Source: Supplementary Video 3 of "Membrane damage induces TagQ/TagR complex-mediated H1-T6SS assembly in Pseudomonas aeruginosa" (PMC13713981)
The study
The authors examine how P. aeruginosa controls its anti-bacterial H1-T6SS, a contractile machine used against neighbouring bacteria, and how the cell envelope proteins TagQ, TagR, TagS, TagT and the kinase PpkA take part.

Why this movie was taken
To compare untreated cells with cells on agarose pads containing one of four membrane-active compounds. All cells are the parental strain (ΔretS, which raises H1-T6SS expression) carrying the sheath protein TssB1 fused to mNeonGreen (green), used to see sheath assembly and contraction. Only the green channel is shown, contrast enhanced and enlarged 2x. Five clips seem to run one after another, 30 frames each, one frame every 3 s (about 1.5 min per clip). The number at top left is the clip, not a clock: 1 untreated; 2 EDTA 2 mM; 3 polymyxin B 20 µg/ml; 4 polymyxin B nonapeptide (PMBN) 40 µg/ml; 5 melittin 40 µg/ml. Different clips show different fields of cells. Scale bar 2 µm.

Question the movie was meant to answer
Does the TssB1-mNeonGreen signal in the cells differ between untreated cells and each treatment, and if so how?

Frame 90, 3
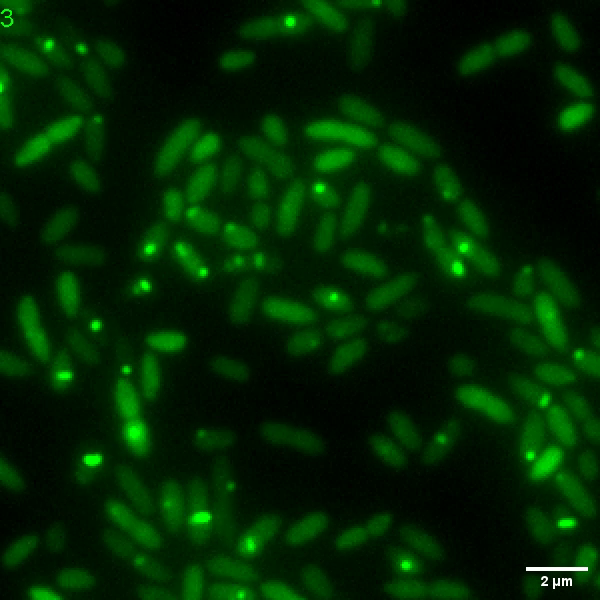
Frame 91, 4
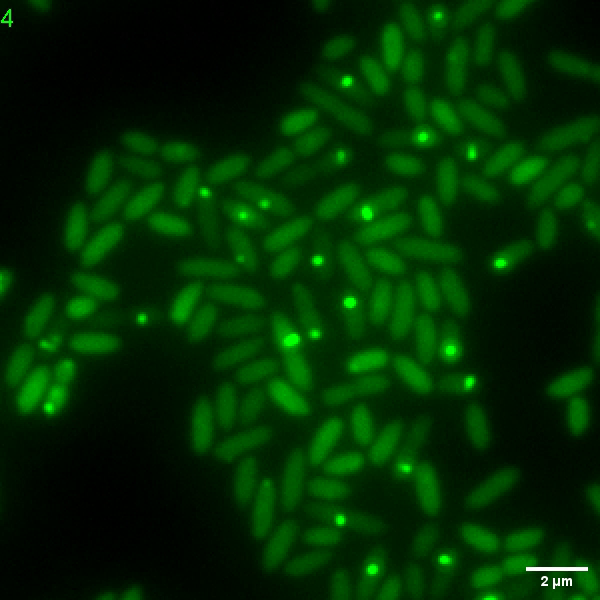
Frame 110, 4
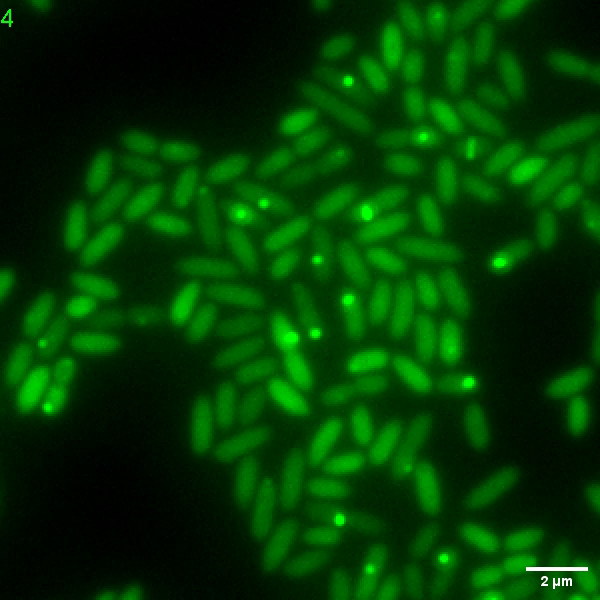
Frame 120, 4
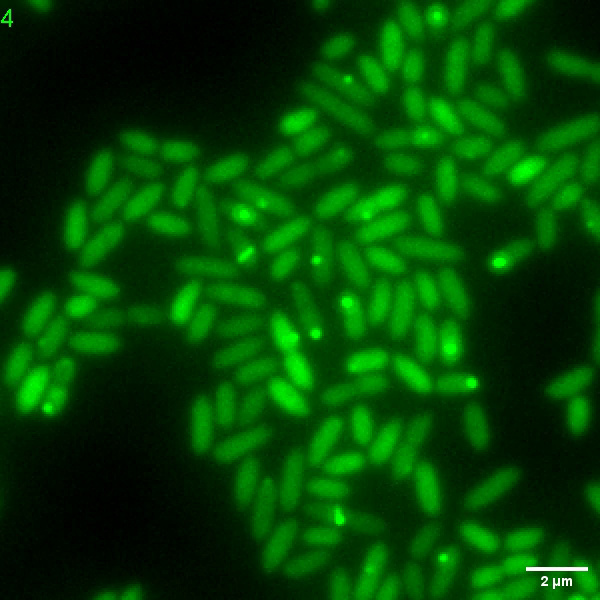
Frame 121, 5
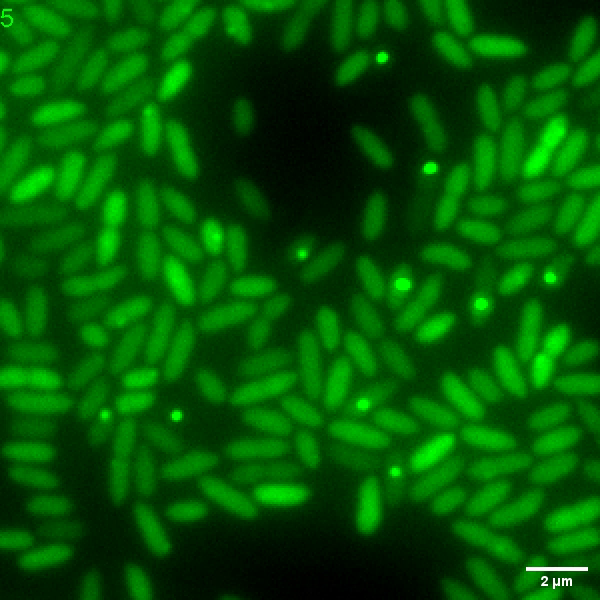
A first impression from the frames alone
A sheath is rebuilt where a focus had vanished more than a minute earlier. This cell has a small focus at frame 91, is smooth in the sampled frames from 94 to 115, then shows a bright straight bar across its width at frame 120, at essentially the same place. A site that stays usable through more than a minute without visible sheath suggests that a membrane complex or baseplate persists, or that the envelope there stays locally disturbed. PMBN clears mostly by dismantling and shows little new firing elsewhere, so rebuilding at an old site is less likely to be coincidence, although a small cell offers few alternative positions.

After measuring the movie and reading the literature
One sheath rebuilt where another vanished earlier
In one Pseudomonas cell exposed to an outer-membrane-damaging peptide, a spot of secretion-machine sheath disappeared within 3 seconds, that place on the cell edge stayed dark for about 70 seconds, and then a new sheath grew from a position that could not be told apart from the first.

P. aeruginosa builds its H1-T6SS in answer to envelope damage. The first reader noticed that in one PMBN-treated cell a sheath focus vanished and a sheath later reappeared in the same place, and suggested that a membrane complex or baseplate, or a local disturbance, persists.

Two limits come first. What persists cannot be tested here, because only the sheath is labelled. And a test of site reuse in the paper's other clips did not support it at this precision: outside one noise-dominated clip and this cell, 0 of 8 vanish/restart pairs fell within 1.5 pixels and 1 of 8 within 3 (0.52 expected, p = 0.43), though 4 of 8 fell within 5 (p = 0.016). The only other long-gap pair restarted elsewhere.

The observation itself holds, in one cell. Every frame shows a round spot on the cell's lower-left edge at frame 91, nothing at 92, and a spot at 118 that grows into a bar by 119-120. The two spots lie 0.69 display pixels apart by fitting, or 1.06 by the cruder detector, about 13-34 nm allowing for drift, which is below one camera pixel. The bar's outer end stays put as it lengthens. Compared with mirror points in the same cell, the site is at background for 24 frames, about 72 s. Carry-over, drift and field-wide defocus are excluded, although one neighbouring focus dims at the same moment.

Chance would give such a match about 1% of the time if sites were uniform, but the event was chosen after it was seen. Of six scored vanishings in the clip, one was followed by a restart; several had too little movie left to tell.

The likeliest cause is ordinary. With the same reporter, repeated assemblies 'from the same site' lasting 151 s on average were reported after AFM puncture, and PMBN was shown to trigger assembly. Another group saw several sheath rounds at one site, with the baseplate protein TssK coming apart and re-forming there, which weakens the idea of a lasting baseplate. A retained membrane complex, sustained local signalling, a fresh unseen attack and coincidence all remain open.

The source paper counts firing events and, in what could be read, does not mention successive sites; its tracking would drop both events. Its Fig. 5 could not be opened.

What is left as new is one example of a long dark gap under chemical damage. Longer PMBN movies with labelled TssM would decide whether it means anything.

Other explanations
Exclusive alternatives, all untested as mechanisms:
1. A membrane complex (TssJLM) stays and is reloaded: about 22%. For: near-zero displacement. Against: TssJLM is not labelled; local rebuilding looks the same.
2. The baseplate persists: about 3%. Against: in P. aeruginosa TssK takes about 39 s to assemble and 61 s to disassemble, and re-forms at the same place.
3. Coincidence in a small cell: about 15%. For: one post hoc event, no general reuse at 3 px in the other pairs, and firing sites may favour some positions. Against: about 1% under a uniform null. The null built from other cells' sites (0 of 3000 draws as close) rests on very few PMBN sites and carries little weight.
4. A new attack from a neighbour at the contact point: about 12%. For: a neighbour's pole lies roughly 0.4 µm away. Against: no focus in that neighbour in frames 91-120; an H2-T6SS hit would be invisible.
5. Loss and return of focus, or splice, ghost or drift: about 3%. Against: flat mirror ratio, growing bar, other foci steady. For: one neighbouring focus dims at frame 92.

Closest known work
Nearest: PMC11881912 (opened). Same reporter; AFM puncture gives one to seven consecutive assemblies 'firing from the same site', mean duration 151 s, range 10-507 s; PMBN (40 µg/ml) also triggers assembly. Differs: the same-site statement is for AFM, and no long dark gap or displacement is given in the passages read. Left as new: one instance of a gap of about 72 s under PMBN.
PMC6657622 (opened): several TssB rounds at one site; TssK disassembles and re-forms there; PppA is needed to relocate. Differs: no PMBN.
PMC4604203 (opened): static TssF/TssK foci in E. coli act as sheath platforms. Differs: species.
PMC10618060 (opened): in Serratia the firing site varies between events.
PMC11323562 (opened): repeated dueling started by H2-T6SS; no same-site distances found.
PMC3616380 was tried and was not available.

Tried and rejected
1. General site reuse. Strict criteria found 3 pairs in 16 clips, including this one. Relaxed criteria gave 73 pairs with p = 0.001 at 3 px, but 63 are from Video 1 clip 9; of its 2 pairs checked by eye, one was plain noise and one a doubtful dim spot beside a bright object. That p is not used. The remaining 10 pairs include this cell twice (the true pair, and the bar's other end at 11.6 px); without both, 1 of 8 within 3 px, p = 0.43.
2. Long gaps only: of 3 entries with gaps of 20 or more frames outside clip 9, one is this pair, one its duplicate, one a restart elsewhere; in all clips 1 of 12 within 3 px against 0.82 expected, p = 0.58.
3. Focus jump at 91-92: rejected for the field.
4. Carry-over from clip 3: rejected.
5. Precursor from frame 112: vanishes when divided by mirror points.
6. Corrections to my first version: Video 2 did give one pair (4.95 px), and the cross-cell null for this cell is too thin to lean on.

